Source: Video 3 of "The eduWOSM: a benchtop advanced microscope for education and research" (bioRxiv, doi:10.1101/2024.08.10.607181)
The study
The authors describe a compact, open-source fluorescence microscope for teaching and research, and benchmark it with example experiments in living cells and with purified proteins.

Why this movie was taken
It belongs to the test of single-molecule imaging. It is an in vitro microtubule gliding assay, with no cells. The microtubules are sparsely labelled with the dye HiLyte 647, so that bright spots are intended to be individual fluorophores on tubulin; the rest of each microtubule is not labelled. Excitation is with a red LED, 500 ms exposure. The motor protein and tubulin source are not given in the text available. The two panels appear to show the same field: left, the fluorescence alone; right, the same with a clock, a scale bar and, in later frames, green lines, which appear to be the computed spot trajectories (an overlay, not fluorescence). The clock runs from 00:00 to 03:19, read as min:s, over 200 frames, so about 1 s per frame. Scale bar 20 µm.

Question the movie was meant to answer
Can individual labelled spots be followed over time with this microscope, and how do their position and brightness behave during the recording?

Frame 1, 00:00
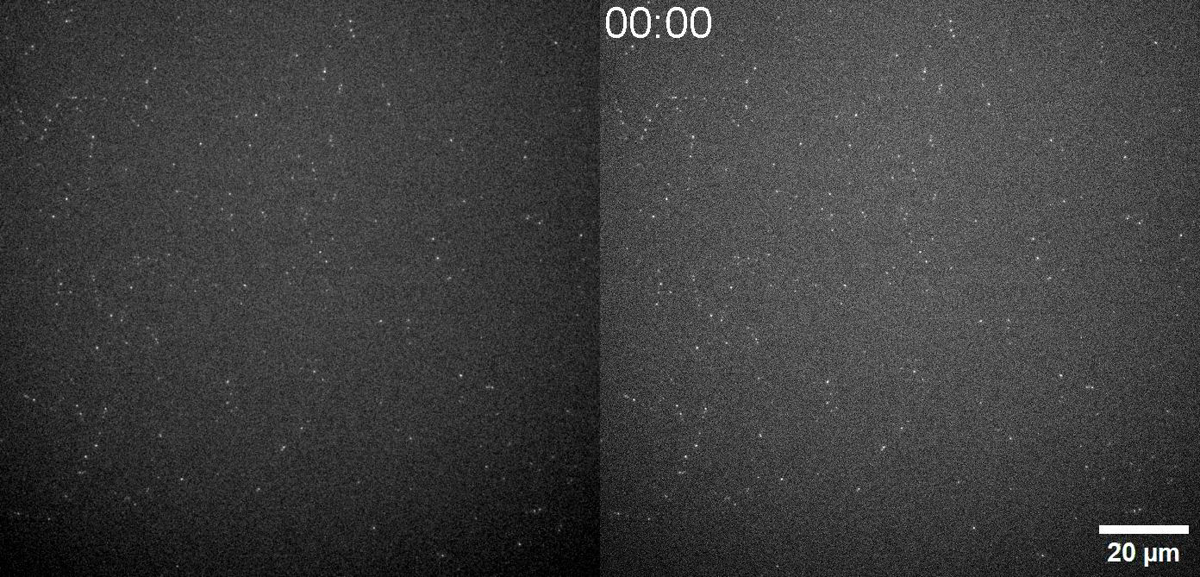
This is a reconstituted motility system with no cells: motor proteins anchored to the glass should bind microtubules and, fuelled by ATP, step along them. Because the motors are held in place, each step pushes the microtubule instead, so the filament glides over the surface. The motor isn't named; kinesin is a common choice in such assays. Only rare tubulins carry HiLyte 647, so the lattice itself is invisible. A dye built into the lattice should travel with its filament, so its position reports gliding, while its brightness reports the dye's own photophysics: a lone fluorophore should bleach in one abrupt step, several in successive steps.

At the start, many dyes are still emitting, as scattered diffraction-limited points over a diffuse background. Some points line up in short rows or loose arcs, probably several labelled tubulins along one unlabelled microtubule; isolated points could be sparsely labelled filaments or tubulin stuck to the glass. Brightness varies and a few points are paired or elongated, so some may hold more than one dye, though uneven illumination and focus also contribute. Most points stay compact through the 500 ms exposure, which argues against very fast gliding, but one frame cannot show whether the microtubules are moving.

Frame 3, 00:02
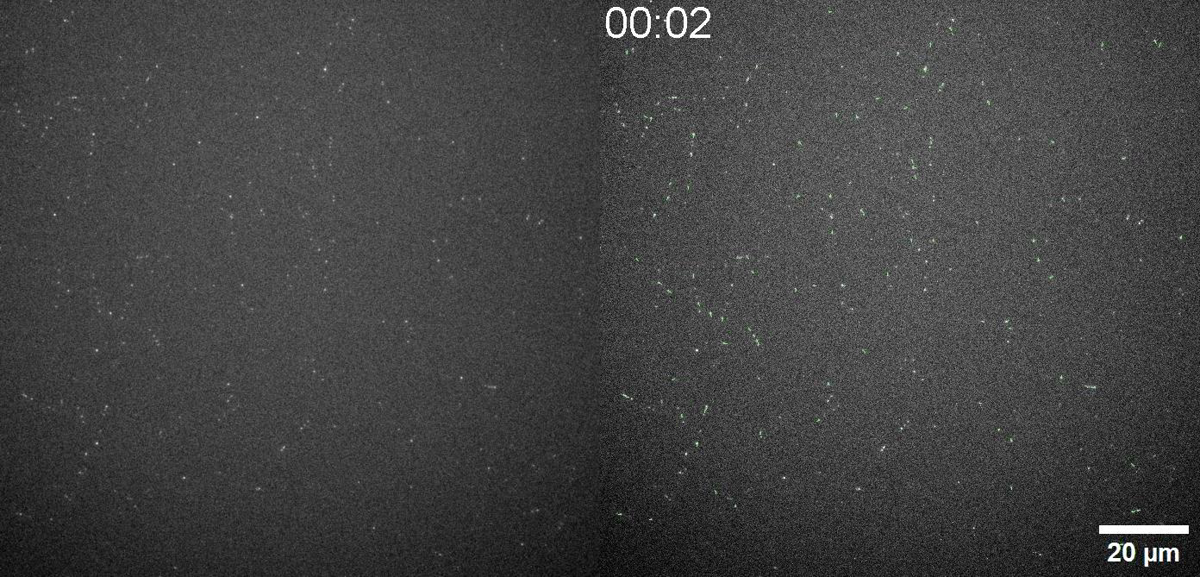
The microtubules are gliding already, carried by the anchored motors, with the sparse dyes riding along. Over two seconds most labels shift by about half a micrometre, and in different directions: two neighbouring points in the lower-left chain creep the same way and keep their spacing, while a point above them moves the opposite way. Stage drift would shift everything together, whereas these shifts nearly cancel across the field, so separate filaments are each being driven in their own direction, probably set by their polarity. The shared shift also supports reading that chain as labels on one lattice.

The shift gives roughly 0.27 µm/s. It is well above the localization error of roughly 0.05–0.1 µm, though two seconds is a short sample. A minority of points barely move, and could be stalled filaments or tubulin stuck to the glass.

Short, variously oriented track overlays now mark many points. The number of visible labels is almost unchanged and the image contrast changed after the first frame, so bleaching cannot yet be claimed.

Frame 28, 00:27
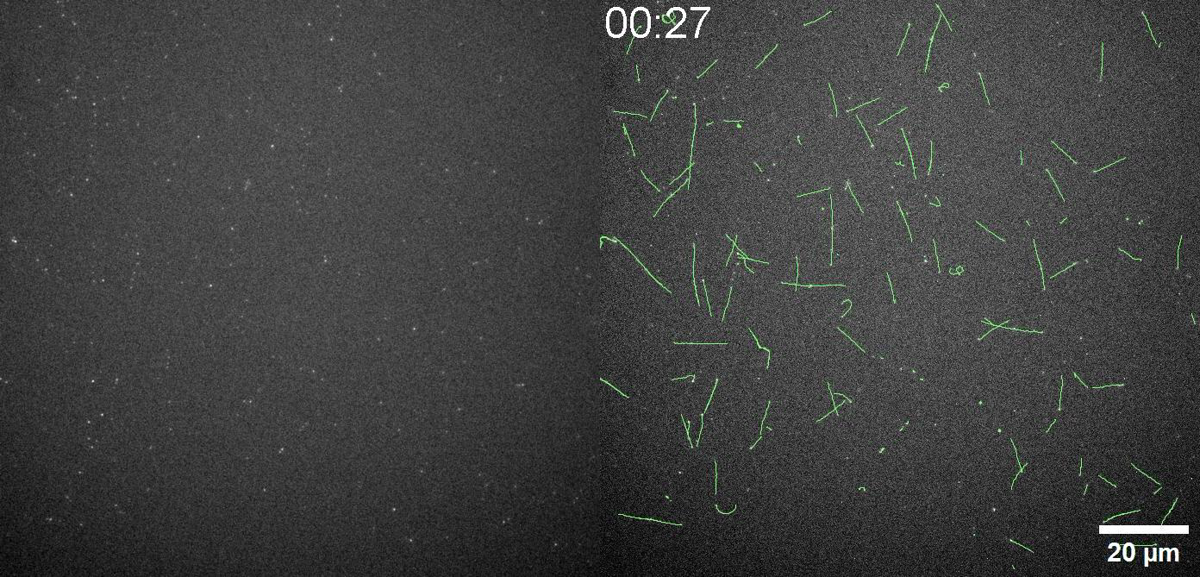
The surface motors are propelling microtubules steadily and processively: individual labels advance at about 0.28 µm/s throughout, or 7–8 µm since the start, most of them nearly straight. Tracks longer than that hold the paths of two or more labels. Several points stay put, so stage drift is excluded; these are probably stuck tubulin or immobilised filaments. An elongated one in the lower middle is nearly immobile, creeping only about half a micrometre.

Short, aligned track segments, such as a horizontal pair and a vertical row, grow until they join into single lines. The trailing dye thus travels the path of the one ahead, strong evidence that these labels share one lattice sliding along its own axis. The varied headings suggest that motors are not aligned on the glass and each filament's polarity sets its course.

A few paths curl into hooks or small loops a few micrometres wide, probably where a leading tip catches and the filament bends or swirls, or where a microtubule is curved.

Visible labels have begun to thin out, from about 230 points to 200. The overlay retains past positions, so a track without a visible spot could mean bleaching, dimming or lost tracking.

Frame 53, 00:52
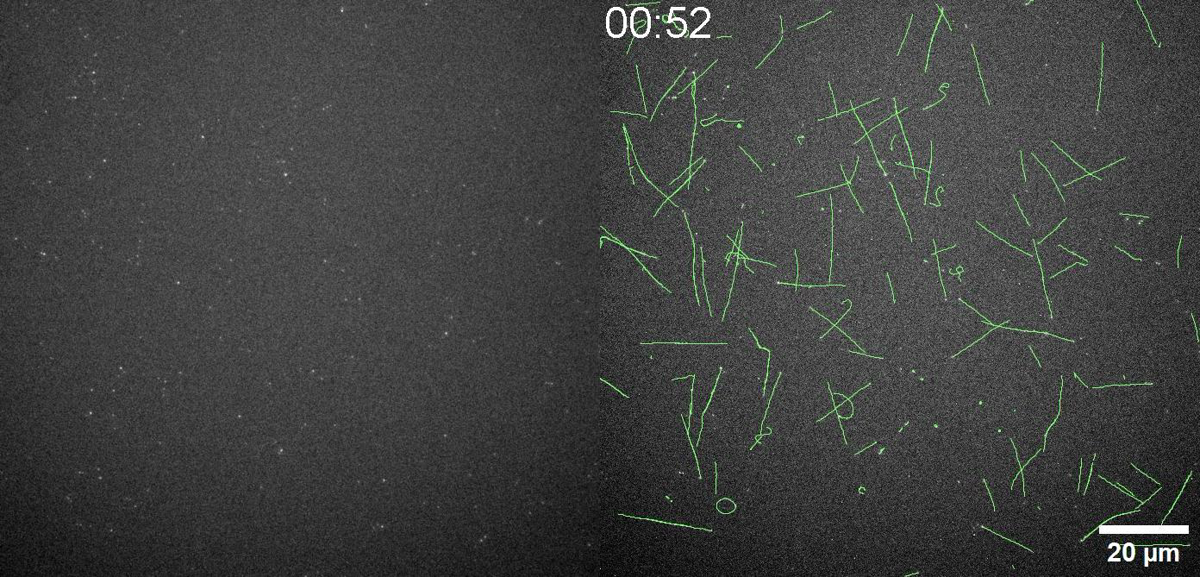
The surface motors keep pushing filaments at constant speed: labels on straight paths gain about 7 µm in 25 s, or 0.28 µm/s, matching the earlier pace. There is no general slowing, so ATP and motor activity are probably not limiting.

In the lower left, a dye completes its first circuit, bending its half-circle into a closed ring about 4 µm wide. It moves at about 0.24 µm/s, slightly slower than straight runs, with dimmer labels following the same circle. Motors therefore still drive this filament while something steers it, probably a pinned leading tip or a curved lattice, and the bending may cost some speed. Most straight paths cross older ones without deflecting, as expected if the earlier filament has moved on.

Some tracks now stop because their dye goes dark. The leading label on the long vertical path near the centre vanishes within a second or two at about 00:40, while two labels behind it on the same line glide on at full speed. On the lower-left horizontal path a label disappears abruptly at about 00:51 while another ahead keeps moving. The lattice is still there and still driven, so detachment, stalling or defocus cannot explain these losses; single-step bleaching, or a long dark state, can.

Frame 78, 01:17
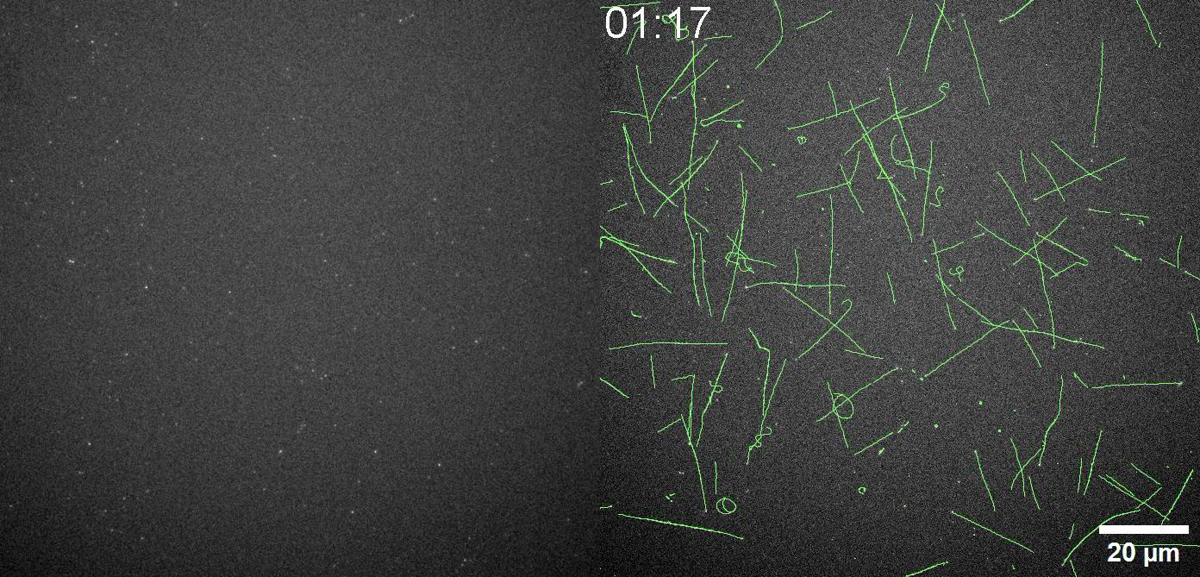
The surface motors still drive filaments at an unchanged pace. Several straight tracks, with different headings and well apart, each gained about 7 µm in 25 s, or 0.28 µm/s. Such uniformity suggests that speed is set by the motors' stepping rate, not by a filament's position or direction, with no sign of ATP running short. Filament length cannot be compared, because the lattice is unseen.

The central vertical track has lengthened again, by about 7 µm. Its leading dye went dark at about 00:40, but the next label on the same lattice has glided up to that point and now extends the line, so the filament never paused.

A second looping path, in the lower middle, has now closed into a ring, and the older ring has gained an arc inside it. Motors are probably still pushing filaments whose tips are pinned or whose lattice is curved, without exact retracing. The label drawing the lower-middle ring drops to about half its signal in one step near 00:53 yet keeps circling at the same pace, probably the loss of one of two dyes.

Several other short tracks did not grow while neighbours advanced, so their endings are local; bleaching is likely for some, but lost tracking or detachment remain possible for labels travelling alone. Stationary points persist, consistent with stuck tubulin.

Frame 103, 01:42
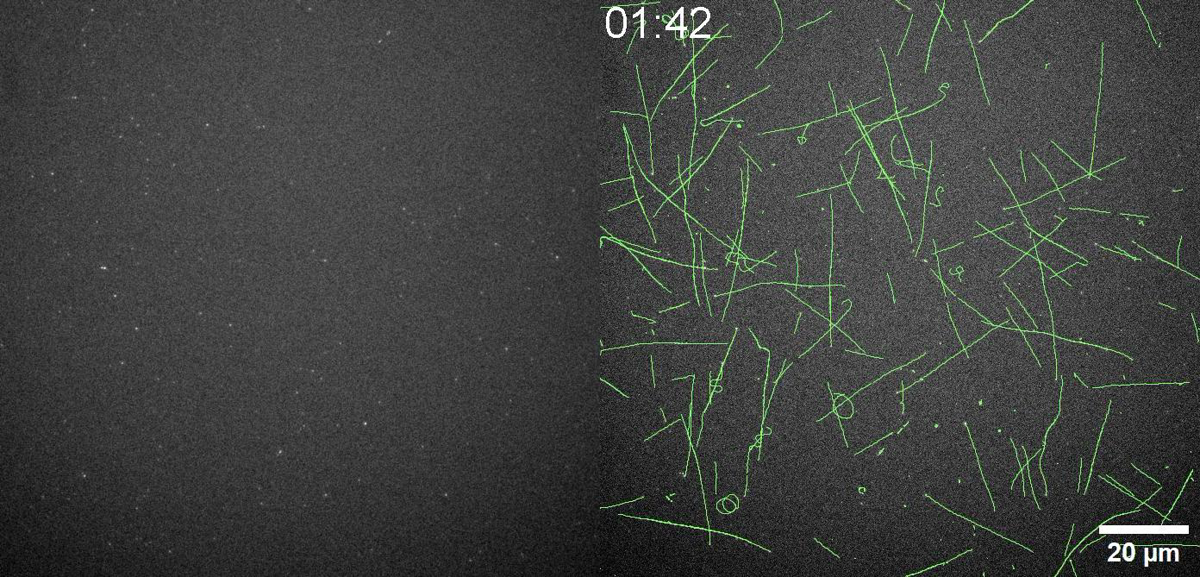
The anchored motors keep their pace. Well-separated filaments with different headings each advance another 7 µm or so in 25 s, again about 0.28 µm/s, with steady growth throughout. They include the central vertical track and a leftward one that veers gently as it advances, perhaps because its leading tip wanders before the next motors capture it. One bright, elongated label at the left travels at the same speed and stays visible, with about three times the signal of a typical dim label, so it probably carries several dyes.

Both rings are still turning. The lower-left label adds roughly half a turn, but its second loop is offset, so the circling filament is probably shifting rather than pivoting on one fixed point. The lower-middle ring gains no new track, yet its label, now at half brightness, continues around the existing path at about 0.25 µm/s. A track that stops growing therefore need not mean a stopped filament.

More labels go dark abruptly, in some cases while another label on the same path glides on, which points to bleaching. New short tracks also appear between older ones, so some labels have only now been picked up: filaments may have landed, come into focus or been re-detected. Net label number is therefore not a simple count of bleaching.

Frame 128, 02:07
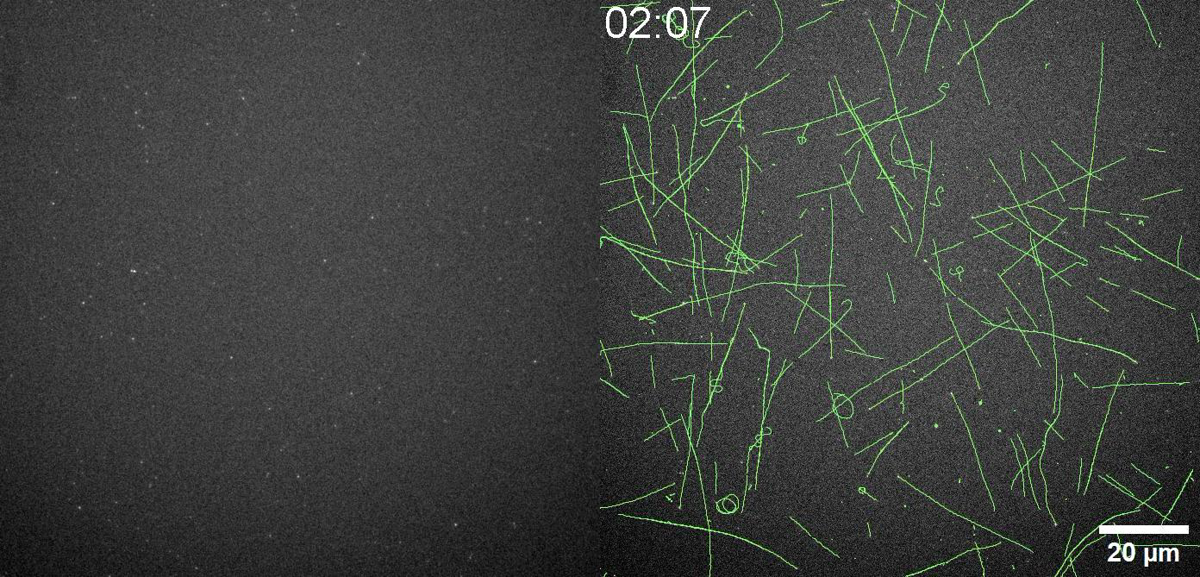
The anchored motors show no general slowing. The bright, elongated label at the left advances evenly by about 7 µm in 25 s (0.27–0.28 µm/s) and keeps emitting, as expected for a filament carrying several dyes. The gently veering leftward track has met a segment ahead of it, but the labels ahead run on a slightly steeper line, so these are more likely two filaments whose paths meet than one lattice.

In the lower middle, the elongated label that has been almost immobile since the start holds for the first six seconds, then at about 01:48 moves off at the full 0.28 µm/s. A faint row of labels about 6 µm behind starts in the same instant and direction, so they share one lattice that was held, probably by an inactive motor or surface defect, until it came free. Another label, rocking in a tight loop about 9 µm ahead, leaves within a second or two but on a different heading. The two were probably caught on the same obstacle, or on each other; no link is visible.

The central vertical filament keeps gliding, although its drawn track barely lengthens. The lower-left ring likewise adds little track while its label keeps circling, once in about 50 s. Visible dyes are sparser, about 130 points against 230 at the start, consistent with cumulative bleaching.

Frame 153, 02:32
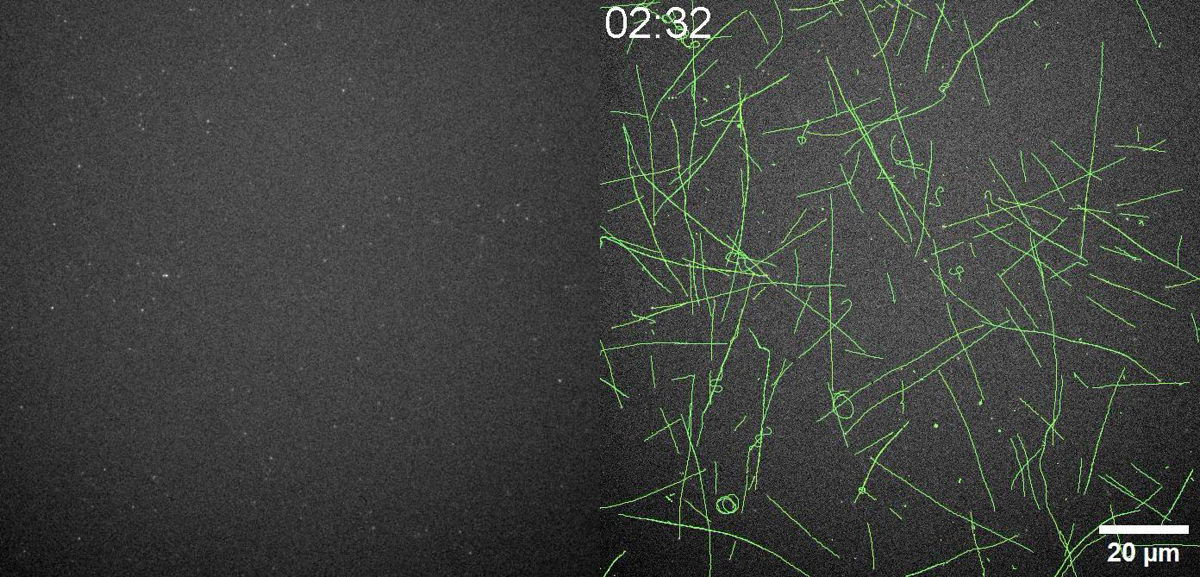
The anchored motors are still driving filaments at about 0.28 µm/s: the elongated label at the left moves another 7 µm or so and stays visible. The central vertical track now also gains about 7 µm at a steady pace. This filament did not pause and restart: a brighter label, gliding steadily behind the others on the same lattice since the start, has reached the end of the recorded path and now extends it. Near 02:30 this label loses about half its signal in one step without changing pace, probably one of two dyes bleaching.

In the lower middle, the filament freed at 01:48 glides through the place where another label had drawn a tight loop earlier, passing it at about 02:18. It does not circle there but runs straight on for another 3 µm, so whatever held the earlier label no longer captures this one. At the top, a long straight track joins a hooked segment ahead of it, either one lattice sliding through the same bend or separate filaments following one another.

The lower-left ring adds little new track because its label is retracing the circle, and a dim label still goes around the lower-middle ring. Some tracks end and new short ones appear, so each ending has to be judged from its own label.

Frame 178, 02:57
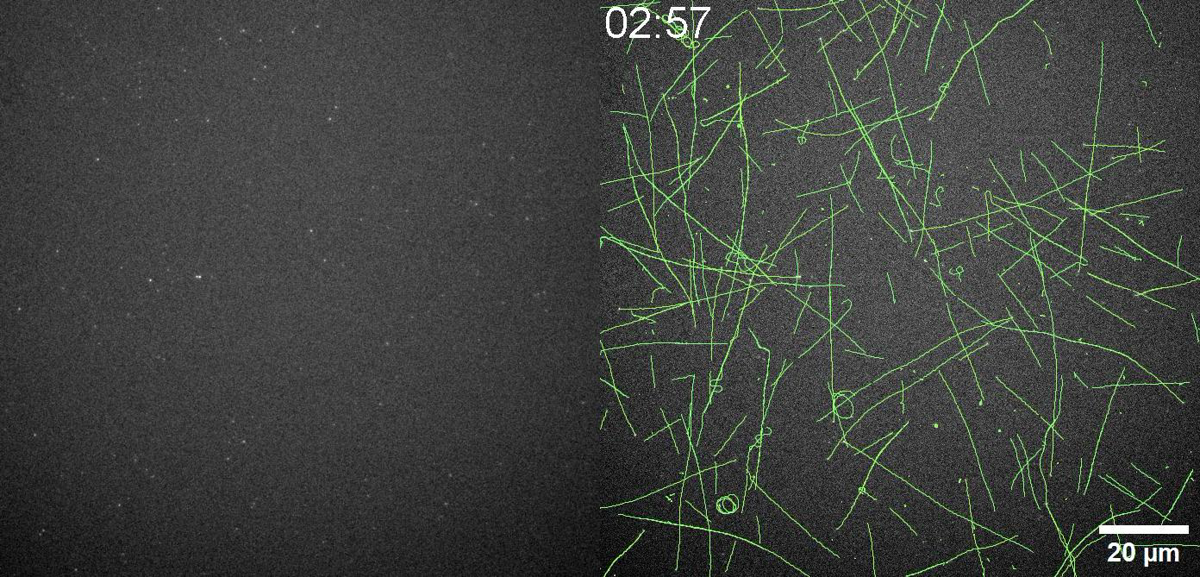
The anchored motors still push filaments at about 0.28 µm/s after nearly three minutes, so ATP and motor activity remain sufficient. The elongated label at the left gains another 7 µm or so, and a fainter label heading left, just right of centre, covers the same distance at the tip of its track. Label brightness therefore does not predict speed, as expected if the dye is a passive passenger on the lattice.

In the lower middle, the curved track continues beyond the tight loop on almost its former heading. The faint labels that sat about 6 µm behind the leading one now pass the same places about 21 s after it, exactly the delay expected at this speed for labels on one lattice sliding along its own axis. The tight loop itself belongs to a different label that rocked there earlier. A short hook also forms at the left, so local steering continues.

The lower-left ring adds almost no new track, but its label is still going round, and a dim label still circles in the lower middle. Further labels vanish abruptly while companions on the same path glide on, as bleaching predicts; for labels travelling alone, detachment or lost tracking remain possible.

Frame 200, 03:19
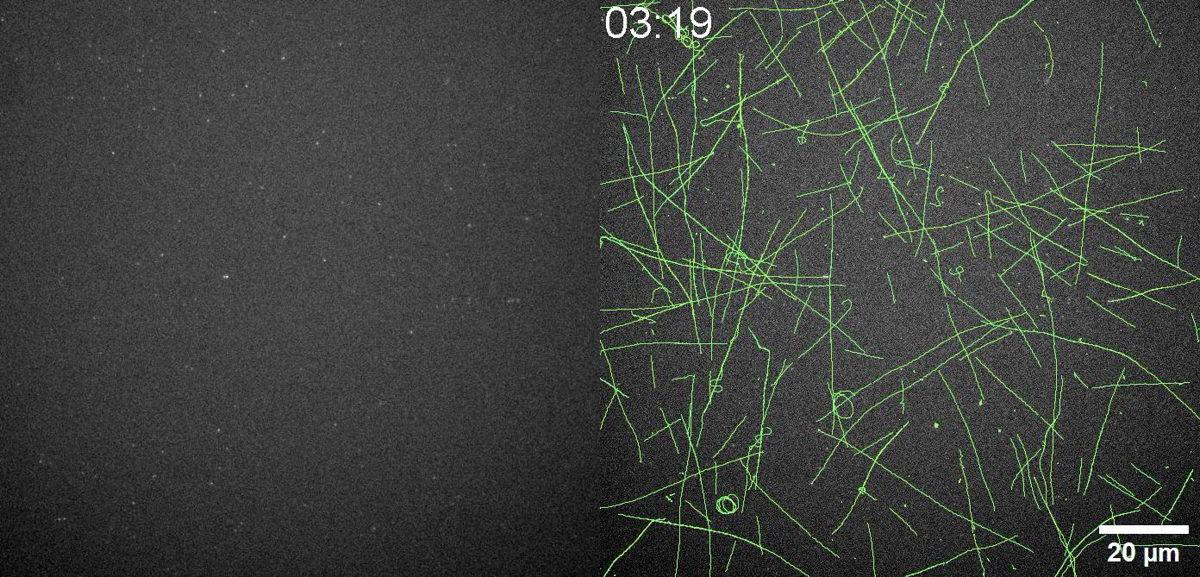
The anchored motors are still pushing filaments at full pace as the recording ends, so neither ATP nor motor activity has visibly run down in over three minutes. The elongated label advances about 6 µm in 22 s (0.28 µm/s), reaching the old path of the central vertical track without slowing or turning. Fainter labels heading left, and one gliding obliquely below the lower-middle ring, cover about the same distance. The same speed in different directions again points to a stepping rate shared by the motors, with each filament's orientation and polarity setting its course.

The rings gain almost no new track, but the lower-left filament is still turning: its label is finishing about its fourth circuit, and a dim label still moves round the lower-middle ring. These filaments were confined to their circles, not stalled.

For the original question, the dyes serve well as position markers, since many labels can be followed for several micrometres. About 110 labels are visible against about 230 at the start, which fits cumulative bleaching, although landing, detachment and focus also affect their number. The elongated label remains bright, as expected if several dyes share its load of bleaching, while many dim labels have each gone dark in one step.

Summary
Motors fixed to glass, powered by ATP, push microtubules along while rare HiLyte 647-labelled tubulins ride as passengers and reveal where each otherwise invisible lattice goes. Gliding was under way by 00:02 and kept one pace, 0.28 ± 0.02 µm/s on straight paths, through 03:19, with no visible run-down of ATP or motors. Headings varied widely and a few points stayed still, which excludes stage drift.

Labels in a row followed one another along the same path, as expected if they share one lattice sliding along its axis. Some paths hooked or looped. A ring about 4 µm wide closed by 00:52 and a larger one, roughly 5–6 µm wide, by 01:17. Both later stopped gaining track because labels retraced them; the first turned about four times in all. A filament held in the lower middle came free at about 01:48. Visible labels fell from about 230 to 110, many of them vanishing abruptly.

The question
For position, the answer is clear: many labelled spots can be followed for several micrometres with 500 ms exposures, some across most of the recording. Their paths are mostly straight and steady, with some curves, loops and stationary spots.

For brightness, the answer is also largely positive. Labels hold a steady signal, then many vanish within a second or two. In about twenty cases another label on the same path kept gliding at full speed, so the filament had not detached or stalled; the leading label of the central vertical filament at 00:40 is one. The last level before such losses is nearly the same from label to label, and some brighter labels first drop to about half without changing speed. This is what single fluorophores predict, though dim labels lie near the detection limit and a long dark state can look like bleaching. The elongated label probably carries about three dyes. Not every track ending is bleaching: some labels leave the field, retrace a path or are simply lost.

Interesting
1. Filaments in different directions, with bright or faint labels, share one speed. This suggests that the motors' stepping rate sets gliding, with little drag limitation. Work with kinesin likewise found no correlation between speed and the number of bound motors (PMC6510761). I am confident of the speed, less of the cause. Kinesin-1 moved similarly labelled microtubules at 0.43–0.77 µm/s elsewhere (PMC10505170), so the slower pace here does not identify the motor. Varying ATP and motor density would test it: speed should follow ATP but change little with density.

2. Two filaments circle for minutes at about 0.24–0.27 µm/s, up to 15% slower than straight runs. Leading tips may be pinned, or lattices may be curved; in simulations, filaments pinned at one end either rotate steadily or beat back and forth (PMC12056559). I am confident of the circling, unsure of its cause. A second, dense lattice label would show tips and shape; fewer inactive motors should reduce rings if pinning is responsible.

3. The held filament crept about a micrometre before it glided off at full speed, and a label rocking in a tight loop 9 µm ahead left within a second or two. Surface obstacles such as defective motors are thought to pin microtubules (PMC9719553), and a shared obstacle, or one filament caught on another, would explain the coincidence. The release is clear, the link is a guess. Adding known fractions of inactive motors should change how often filaments are held and for how long.

